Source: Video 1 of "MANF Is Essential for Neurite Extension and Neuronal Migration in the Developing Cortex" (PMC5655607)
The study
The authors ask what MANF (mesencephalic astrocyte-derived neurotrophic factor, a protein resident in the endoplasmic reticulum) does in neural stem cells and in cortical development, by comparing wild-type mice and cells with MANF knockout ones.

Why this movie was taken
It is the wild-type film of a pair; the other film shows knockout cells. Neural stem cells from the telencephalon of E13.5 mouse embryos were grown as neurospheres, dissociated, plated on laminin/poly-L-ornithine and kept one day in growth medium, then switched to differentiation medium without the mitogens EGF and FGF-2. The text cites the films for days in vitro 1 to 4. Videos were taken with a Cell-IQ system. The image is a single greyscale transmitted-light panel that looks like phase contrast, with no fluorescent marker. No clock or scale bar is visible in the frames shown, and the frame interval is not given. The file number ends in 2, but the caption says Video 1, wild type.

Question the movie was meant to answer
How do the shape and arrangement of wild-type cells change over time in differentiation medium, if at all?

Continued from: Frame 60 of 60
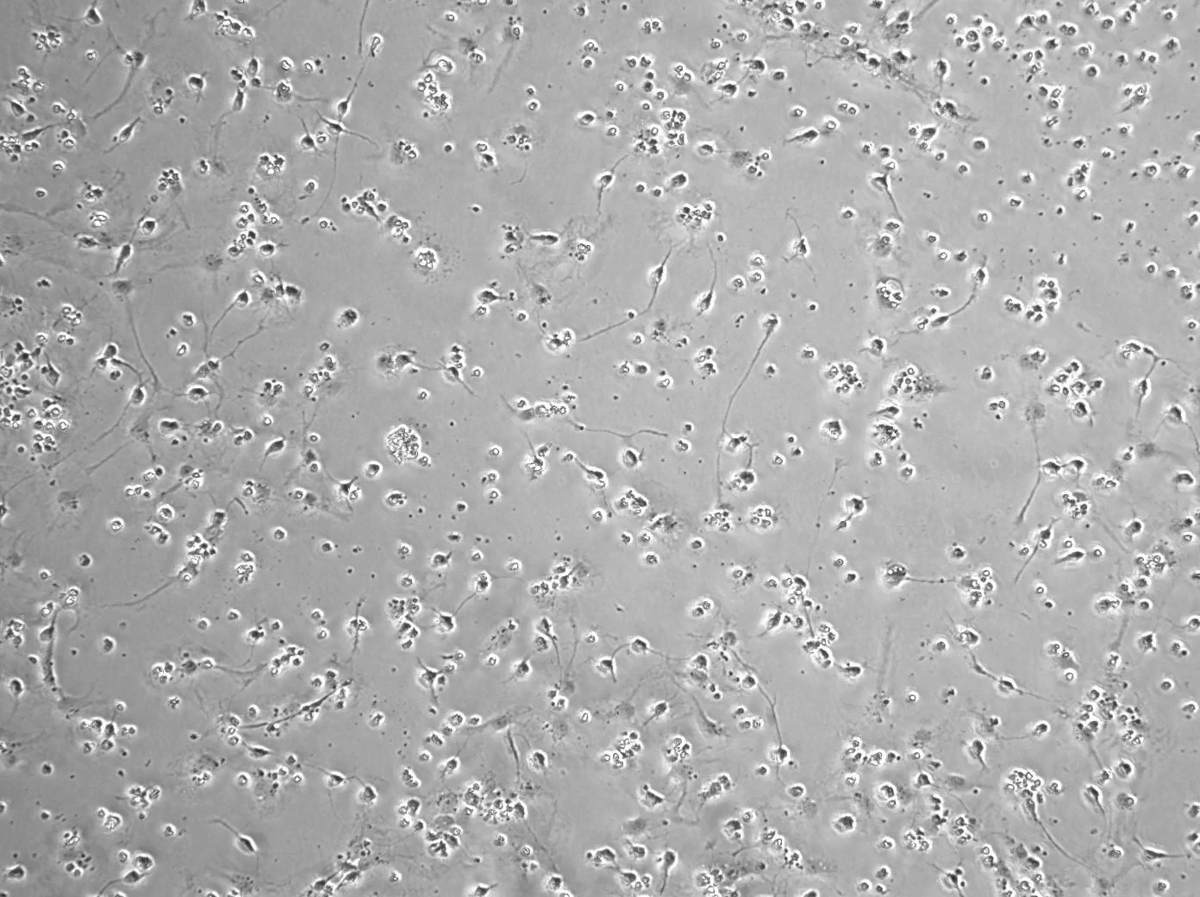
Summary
Wild-type neural stem cells, without EGF and FGF-2, probably use actin protrusion, myosin pulling and laminin adhesion to change shape and move, with microtubules supporting long shafts. Times are frame numbers because the interval is unknown. At frame 1 most cells are compact and scattered singly or in small groups, and few carry processes. Large elongated bodies roughly double to a peak around frames 7–13, together with branched and broad granular cells, then decline to about 20 per field after frame 38. Through frames 17–32 contacts form and break, and several links prove to be passing cells. From about frame 28 some shafts persist longer, notably near the centre, and somata shift along shafts, seen by frames 23–28 and most clearly in frames 46–60. Larger phase-dark bodies of all shapes fall to about a third of their starting number, mostly by frame 35, while small refractile bodies stay near 1,000 per field. By frame 60 these lie singly and in tight clusters among slender process-bearing cells, and links remain local. Some round cells are probably dying, but lineage and viability are unmarked, and in other embryonic cultures partial mitogen deprivation did not significantly reduce viability (PMC3538603).

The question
Wild-type cells do change. A minority goes from compact or short-armed forms (frame 1) to spindle, broad and branched forms (about frames 7–17), and later to slender cells with long, thin processes (frames 32, 50 and 60). Arrangement shifts modestly from scattered cells toward clusters, with refractile bodies that are single or paired falling from about 79% to 65%, and with local, changing links but no field-wide network. The movie answers the question clearly in qualitative terms, but only partly in detail: identities are uncertain between frames, process lengths were not measured across the population, and the days in vitro cannot be assigned. It cannot show which cells are neurons or glia, or what MANF does. The knockout film shows a similar loss of larger bodies and more clustering, but it is one denser field, so the two cannot be compared fairly on arrangement.

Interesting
1. A cell body below the upper-central cluster goes back and forth along a persistent process (near the cluster at frames 51, 53, 55 and 59–60, far from it at 52, 54 and 56–58). This could be two-way somal translocation, or cells swapping places. I am confident of the reversals and less sure of the mechanism, because the sampling is too coarse to follow the path. Sparse membrane and nuclear labels, with and without blebbistatin, would separate these.

2. Some round cells gather into tight clusters, where several processes end (compare frames 1, 50 and 60). The clusters could be anchorage sites, dividing progeny, or dying cells being collected or engulfed. A modest rise in clustering is fairly certain, its cause is not. Live caspase and membrane-integrity dyes, a nuclear reporter and a phagocytosis reporter would test this.

3. Large elongated cells are most frequent around frames 7–13, whereas thinner shafts on small somata stand out by frames 50–60. This could reflect maturation, loss of broad cells, or a change in adhesion. The population change is fairly certain; its meaning is not, because few cells were followed throughout and at least one spindle turned into a stationary round cell (frames 53–54). Lineage tracking followed by nestin, βIII-tubulin and GFAP staining of the same cells would test this.

